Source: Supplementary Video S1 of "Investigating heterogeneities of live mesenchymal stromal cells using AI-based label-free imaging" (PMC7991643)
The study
The authors train neural networks on paired phase contrast and immunofluorescence images of fixed human bone marrow-derived mesenchymal stromal cells (MSCs), then use them to predict marker images from phase contrast alone.

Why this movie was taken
It demonstrates the method on live, unlabelled MSCs in culture; no treatment is described. Left: phase contrast (20x objective, cells kept in an incubator). Right: computed composite of the same field, not real fluorescence, merging the outputs of five separately trained models: nuclei (blue), CD105 (green), CD29 (yellow), STRO-1 (magenta) and CD44 (orange). The colours stand for predicted staining of the nucleus and of four MSC surface markers. The stated interval is 2 min over 48 h; the printed clock (apparently h:min:s) runs from 00:00:00 to 47:56:42. Many of the file's 1341 frames appear to be repeats. Scale bar 100 µm.

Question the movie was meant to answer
How do the live cells look and behave over two days, and what predicted signal for each marker does the model give, where in the cells and over time?

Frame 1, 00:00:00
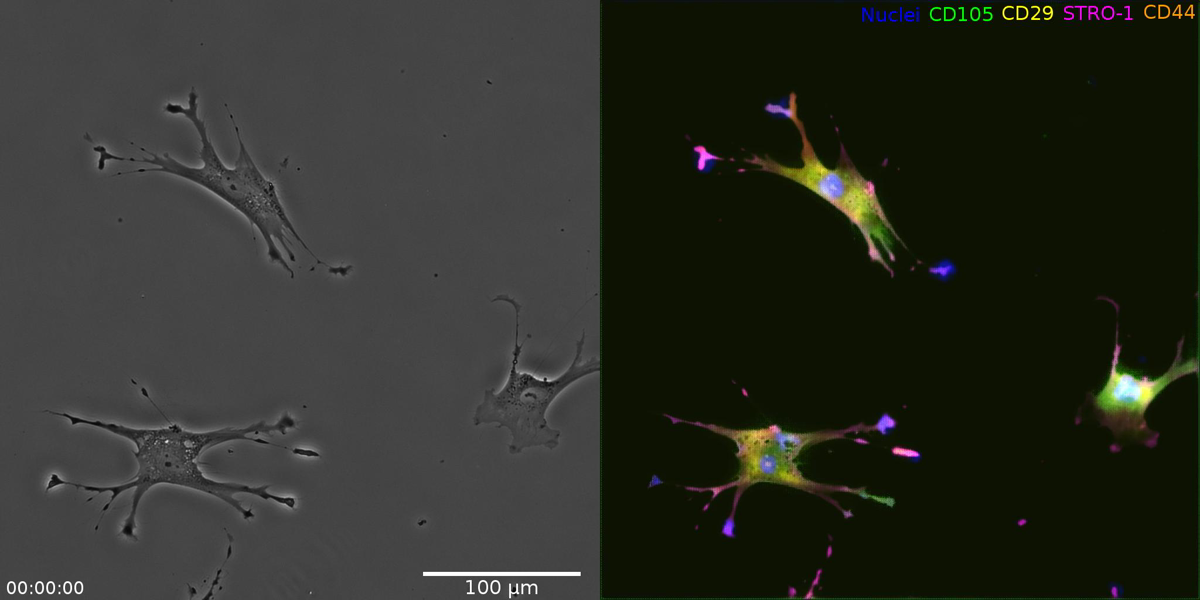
These are human bone marrow stromal cells, adherent and fibroblast-like, which normally crawl by pushing out actin-rich protrusions, gripping the substrate through integrins and pulling in the rear with actomyosin. CD29 is the β1 integrin subunit of those adhesions, CD44 binds hyaluronan, CD105 (endoglin) is a TGF-β co-receptor, and STRO-1 is an antigen associated with stromal progenitors. The experiment asks how untreated cells behave over two days and what marker staining the networks infer from phase contrast alone, so the marker signal is a prediction and not measured protein.

Three sparse cells are attached, with almost no contact between them. The upper cell is elongated with processes at both ends; the lower one is stellate, its club-tipped arms probably left anchored as the body contracted. The cell at the field edge spreads a thin, ragged sheet, possibly a lamella. Beaded strands and detached pieces near the arms look like retraction remnants.

Predicted CD29 and CD105 fill the cell bodies, with CD44 blended in, while STRO-1 is strongest in tips and fragments. Nuclear signal marks one plausible nucleus in the upper cell and two patches in the lower, perhaps binucleate. It also labels arm tips, where no nucleus would fit, so the model probably mistakes compact, phase-dark material for nuclei; STRO-1 there deserves the same caution.

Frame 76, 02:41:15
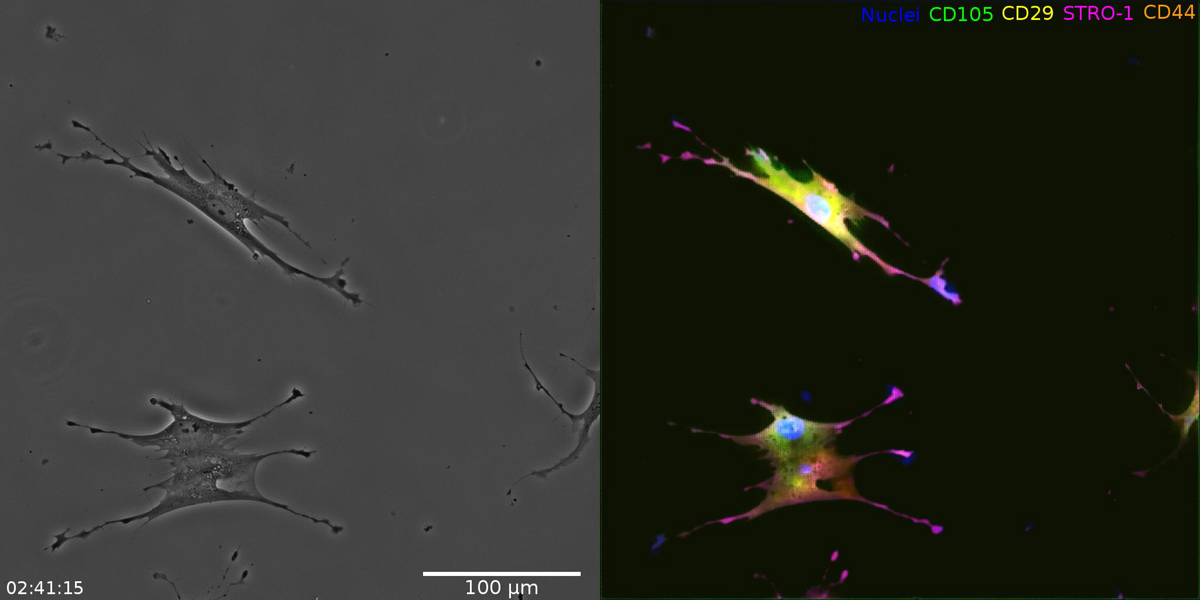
The three cells are remodelling their arms within tens of minutes, and only one makes a clear net move. The cell at the field edge first narrows its ragged sheet into a tail, then pulls its body almost out of view, covering about 25 µm in its fastest half hour. This suggests its rear adhesions yielded under actomyosin pull, so that sheet was not its leading edge. The upper cell largely holds position; its lower process forks, then one branch persists and lengthens, probably because that branch gripped better. The lower cell replaces several arms and spreads its body, leaving its nucleus off-centre.

New branches also carry clubbed tips, so clubs are not only retraction remnants as I first suggested.

The lower cell mostly shows one dominant nucleus, which weakens the binucleate reading. Nuclear prediction at tips appears and vanishes, supporting misclassification. Predicted STRO-1 still follows thin arms, while body CD29 and CD105 fluctuate too fast to imply changed expression.

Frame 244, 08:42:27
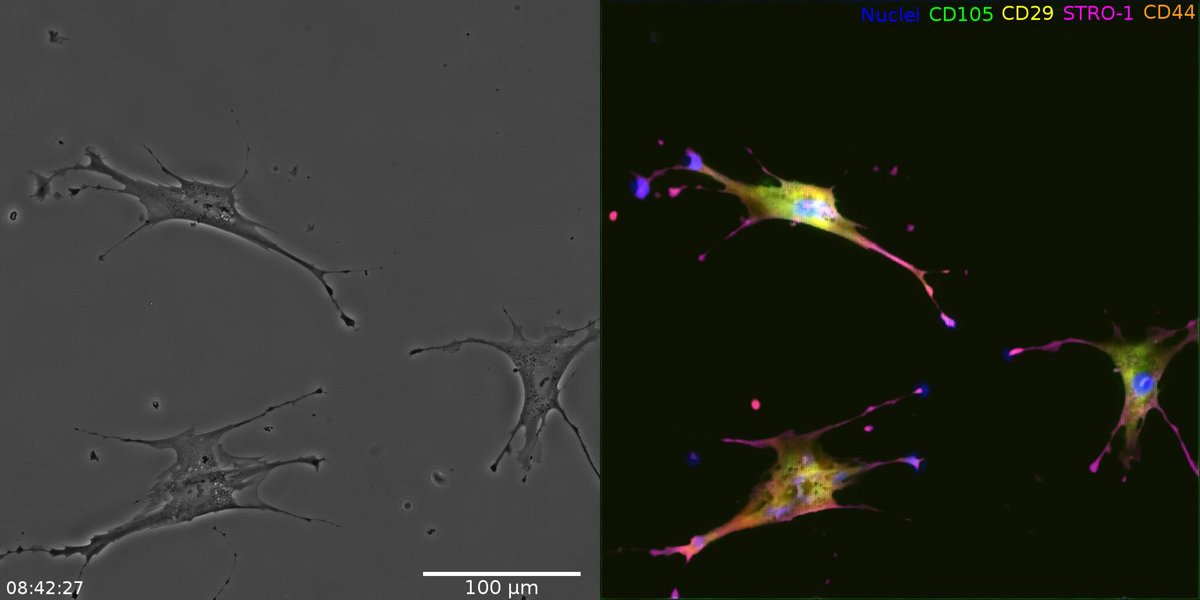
The edge cell has reversed, so its earlier retreat was not a lasting choice of direction. A lobe re-enters by about 03:39, broadens into a ragged lamella, and the nucleus follows by 04:44; later that front narrows into a long arm and the whole body comes into view. This fits actin-driven spreading followed by contraction, with polarity not yet stable.

The upper cell sends its outer process beyond the field by 04:44. The process pulls back only in the last hour, as the body widens and grows a side arm, probably because adhesions at its tip gave way. The nucleus barely moves, so the cell is probing more than migrating.

The lower cell elongates along one thickening arm while the opposite upper arm's tip stays nearly fixed, as if anchored. Its predicted nucleus shifts almost 30 µm in about an hour, then fragments into patches. This could be nuclear movement, but may be the model switching between structures in the thin, granular body. Predicted STRO-1 still favours arms.

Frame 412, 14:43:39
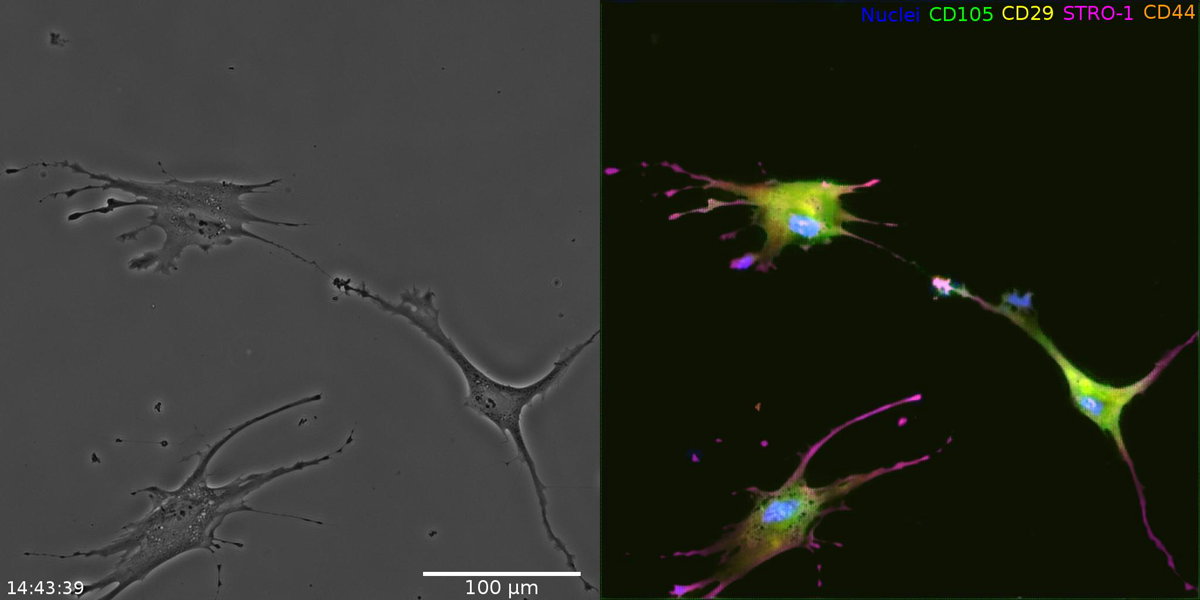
The edge cell has found a grip next to the upper cell. Its body lurches nearly 60 µm away from the upper cell by 10:45, swinging its arm round, then about half that back by 11:43. Meanwhile the upper cell's lower process collapses between 09:40 and 10:45, leaving a thin beaded strand. The edge cell's arm reaches the end of that strand by about 12:41, stays there and thickens as the nucleus moves about 20 µm along it in the last hour. Adhesive membrane or matrix left on the track probably helps hold the tip; true cell-cell contact is not resolved.

The lower cell's upper arm keeps its tip fixed and bows as the body withdraws, strengthening the anchorage reading. Its nuclear patches give way to one main nucleus, so the earlier fragmentation was probably a model error.

Predicted CD105 and CD29 enter the edge cell's arm, earlier mostly STRO-1 and CD44, as it thickens, suggesting that the models follow local thickness and texture. Nuclear signal on its side ruffle is again implausible.

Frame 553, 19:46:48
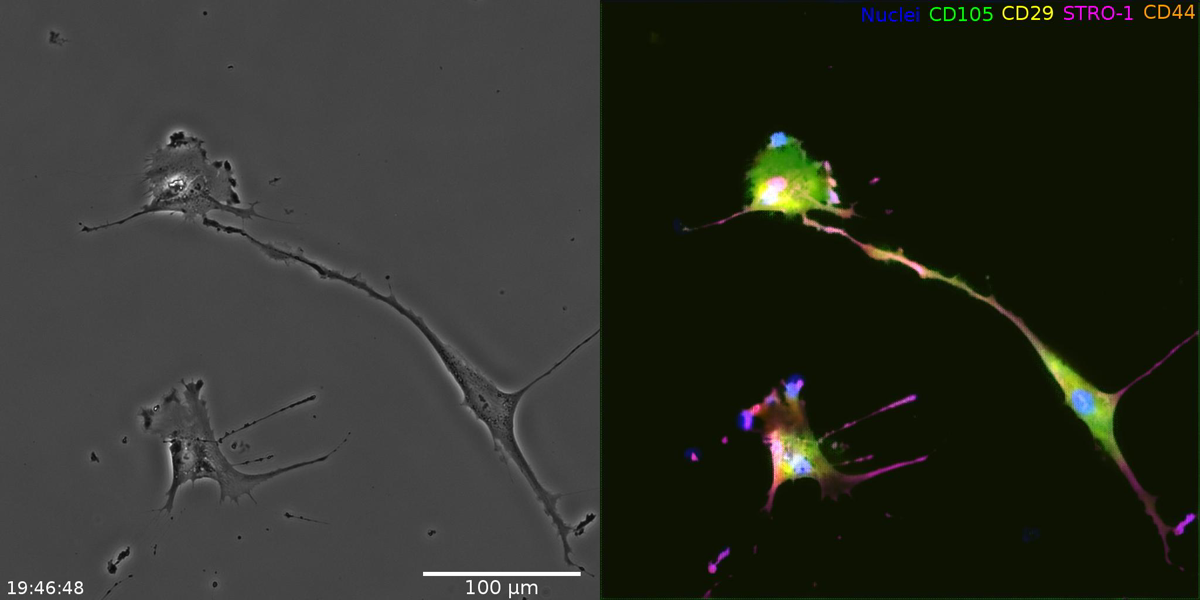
Two cells divide in this interval, while the edge cell follows the track left by its neighbour. The lower cell pulls in from about 17:00, sits as a phase-bright body on beaded retraction fibres by 17:18 and is pinched into two similar lobes at 17:25. Its daughters respread side by side, each with a nuclear patch. One crawls out of the field, trailing a strand that is broken by 19:27; the other, the lower cell from here on, moves its nucleus about 50 µm toward the upper cell.

The upper cell is still spread at 18:23, a bright ball by 18:42 and two-lobed by 19:01, then respreads as one ruffled patch in which the daughters are hard to tell apart. Adhesion loss and cortical contraction followed by cleavage fit mitosis and cytokinesis in both. In other cells retraction fibres keep a memory of the interphase shape (PMC7614879), which fits the new arms appearing along old paths.

The edge cell's arm advances roughly 80 µm after 18:03 with little nuclear movement, up to the upper cell, so it grows without pulling the body along. Contact remains unproven.

Predicted markers saturate together in the rounded cells, and the upper cell's CD44-rich body turns CD105-rich within two hours, tracking shape and optics more plausibly than expression.

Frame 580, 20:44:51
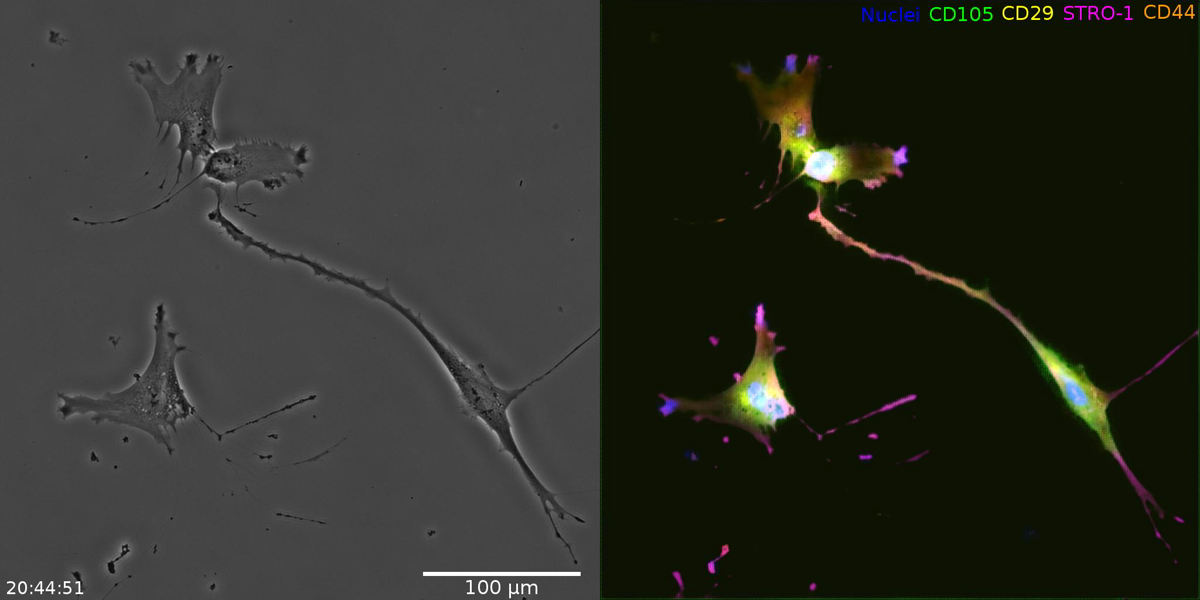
The upper cell's daughters are beginning to crawl apart. After 20:06 they throw out two ruffling lamellae, one advancing about 50 µm away from the edge cell's arm and the other out to the side. Two nuclear patches appear by 20:25, and by 20:44 one lies in each lobe, joined by a narrow waist. Since the cell was cleaved into two lobes shortly before 19:46, the waist is better read as the last link between daughters than as one cell with competing fronts.

The lower cell, now one daughter of its own division, goes through a full crawling step. It extends two front arms, then its rear arms release between 20:19 and 20:31, leaving beaded strands, while its nucleus shifts almost 50 µm over the hour, mostly after 20:19. Front grip followed by actomyosin pull probably explains this order.

The edge cell holds its arm tip in place as the neighbouring body withdraws, and a thin strand bridges the gap, suggesting adhesion but not proving a junction. Nuclear prediction at the advancing tips is again implausible.

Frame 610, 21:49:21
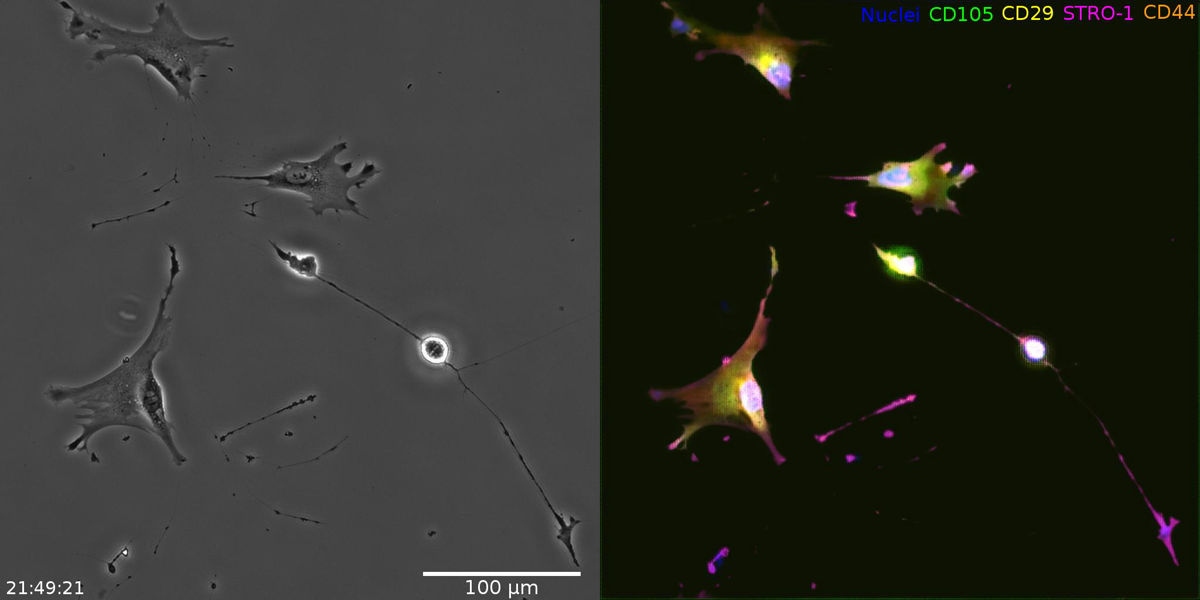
The upper cell's daughters complete their separation: the waist between them gives way by 21:17 to 21:30, about 2.5 h after cleavage began, leaving two independently crawling cells, each with a nuclear patch. Their nuclei move from about 30 to 100 µm apart, one daughter toward the field edge, the other behind a ruffling front with a thin trailing tail. Contact repulsion may contribute, but independent polarity would also do this.

The edge cell loses its bridging strand over the same interval, which weakens the case for a firm junction. Within about 20 minutes its body draws into a spindle, then a phase-bright ball, while the arm thins to a strand ending in a second bright mass. This is the same contraction and loss of adhesion that preceded cleavage in the other two cells, so mitotic entry is the likeliest reading, though a ball alone does not exclude detachment or death. The distal mass is probably cytoplasm trapped in the arm.

The lower cell keeps its nucleus in place while one arm extends about 40 µm.

Predicted CD29 and CD105 saturate even in the distal mass, again tracking optics.

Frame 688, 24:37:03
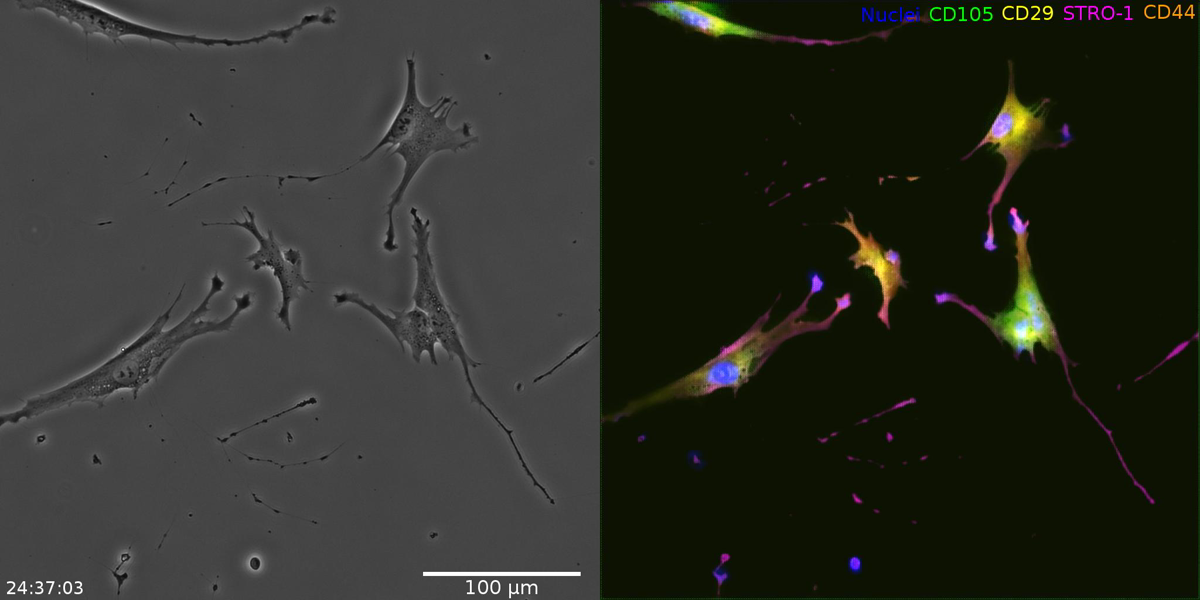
The edge cell divides, and a piece it shed while rounding crawls on its own. Its ball is pinched into two similar phase-bright lobes at 21:55 and these draw apart along the arm by 22:02, but then come together again and spread as one ruffled disc by 22:34. Two nuclear patches stand out in it from about 23:45, so it probably holds two apposed daughters; a furrow that regressed, leaving a binucleate cell, is not excluded.

The far end of the old tail rounds into a bright bead that slides about 60 µm toward the body between 22:15 and 22:34, then respreads into a continuous arm over 100 µm long by 23:13. Two new arms follow by 24:11.

The strand to the distal mass, which I called trapped cytoplasm, breaks by 22:28, and the mass flattens, ruffles and extends processes. No convincing nucleus shows in phase, its nuclear prediction shrinks to a side knob, and both lobes of the division lie elsewhere, so it is probably an anucleate cytoplast; other work indicates that enucleated cells can still polarise and migrate (PMC7500557).

The inner daughter travels about 70 µm, leaving a beaded trail, while its sibling elongates along the field edge. The lower cell becomes bipolar.

Predicted CD105 and CD29 in the fragment give way to CD44 as it flattens, again tracking thickness.

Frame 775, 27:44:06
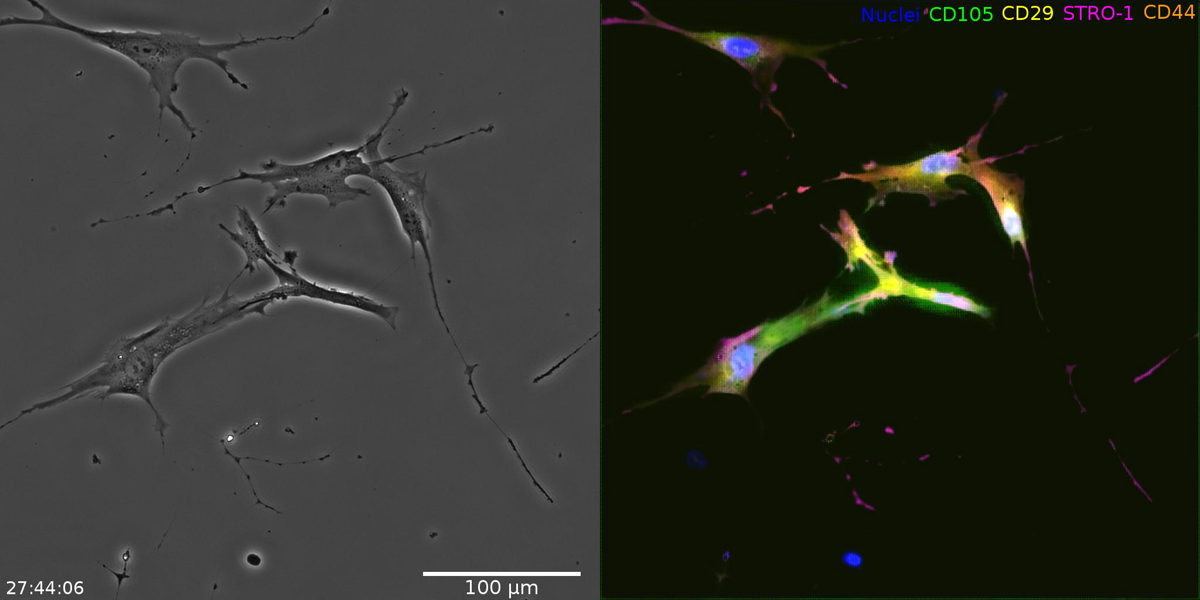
The edge cell's two daughters finally part, roughly 5 h after cleavage. Their nuclei sit about 25 µm apart at 26:07, a thin strand joins the halves at 26:39, and by 27:44 the nuclei are about 60 µm apart. Slow separation of apposed daughters explains this best; late splitting of a binucleate cell after a failed cleavage is less likely. One half keeps the long tail and pulls up against the inner daughter; the other follows its arm to the small fragment. With both nuclei accounted for, the fragment is better explained as a cytoplast than as a daughter.

The inner daughter turns back along its own beaded trail, its nucleus moving almost 50 µm, which supports remnant guidance. The lower cell's arm reaches the fragment and thickens. These contacts persist for over an hour, so any repulsion is weak; adhesion, overlap or refusion of the fragment cannot be distinguished.

Predicted CD105 and CD29 brighten in the narrowed bodies, and CD105 spills into the phase halo outside the cells, further evidence that the model reads optics.

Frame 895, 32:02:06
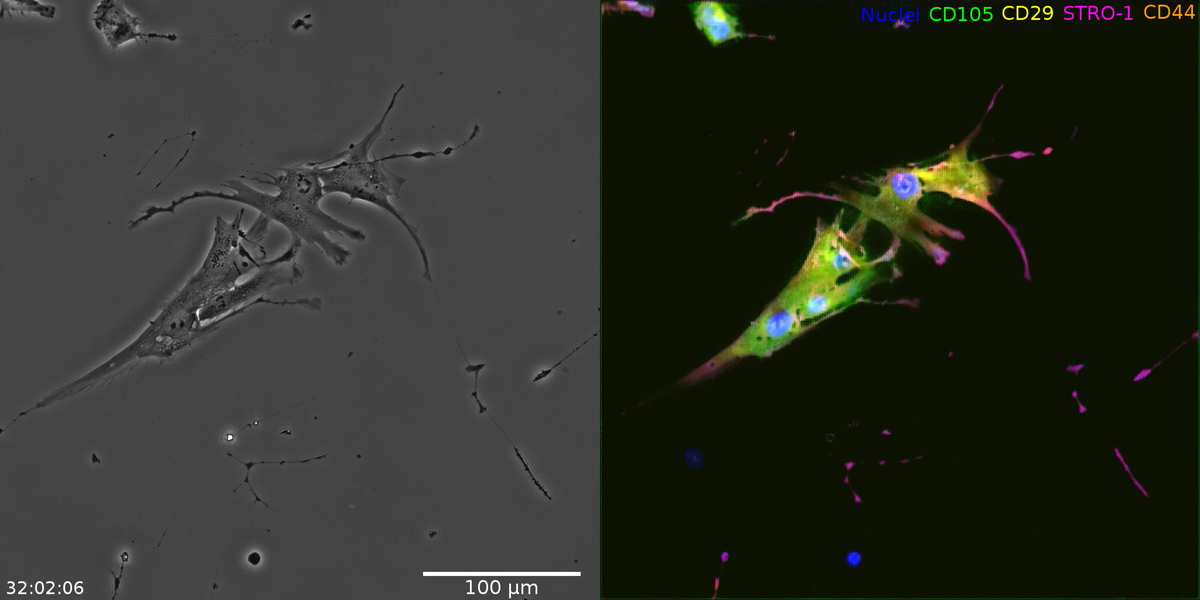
The field-edge daughter divides while the other cells gather into a cluster. It thins, rounds into a bright ball by 31:16 and is pinched into two lobes at 31:30, about 12.5 h after its own birth by cleavage. The lobes are separate bodies by 31:42; one is already leaving the field and the other is respreading by 32:02. This separation takes minutes, unlike the edge cell's hours.

In the cluster, contact still provokes little lasting repulsion. The edge-cell half at the fragment turns and slides along the lower cell, its nucleus covering about 100 µm by 30:38. The lower cell then releases a side arm by 31:16 and shifts its nucleus roughly 45 µm forward. A phase-bright seam suggests two apposed cells, not fusion. The fragment now merges visually with their sheet, and a small nuclear patch there keeps its cytoplast identity uncertain.

The inner daughter pushes a fingered lamella toward them from 29:53. The tailed half snaps its tail after 31:16, leaving distal pieces, and its body draws inward, probably through contractile tension. Its nuclear prediction vanishes although the body spreads, more likely a missed nucleus than a lost one.

CD105 and CD29 predictions again brighten in the rounded dividing cell.

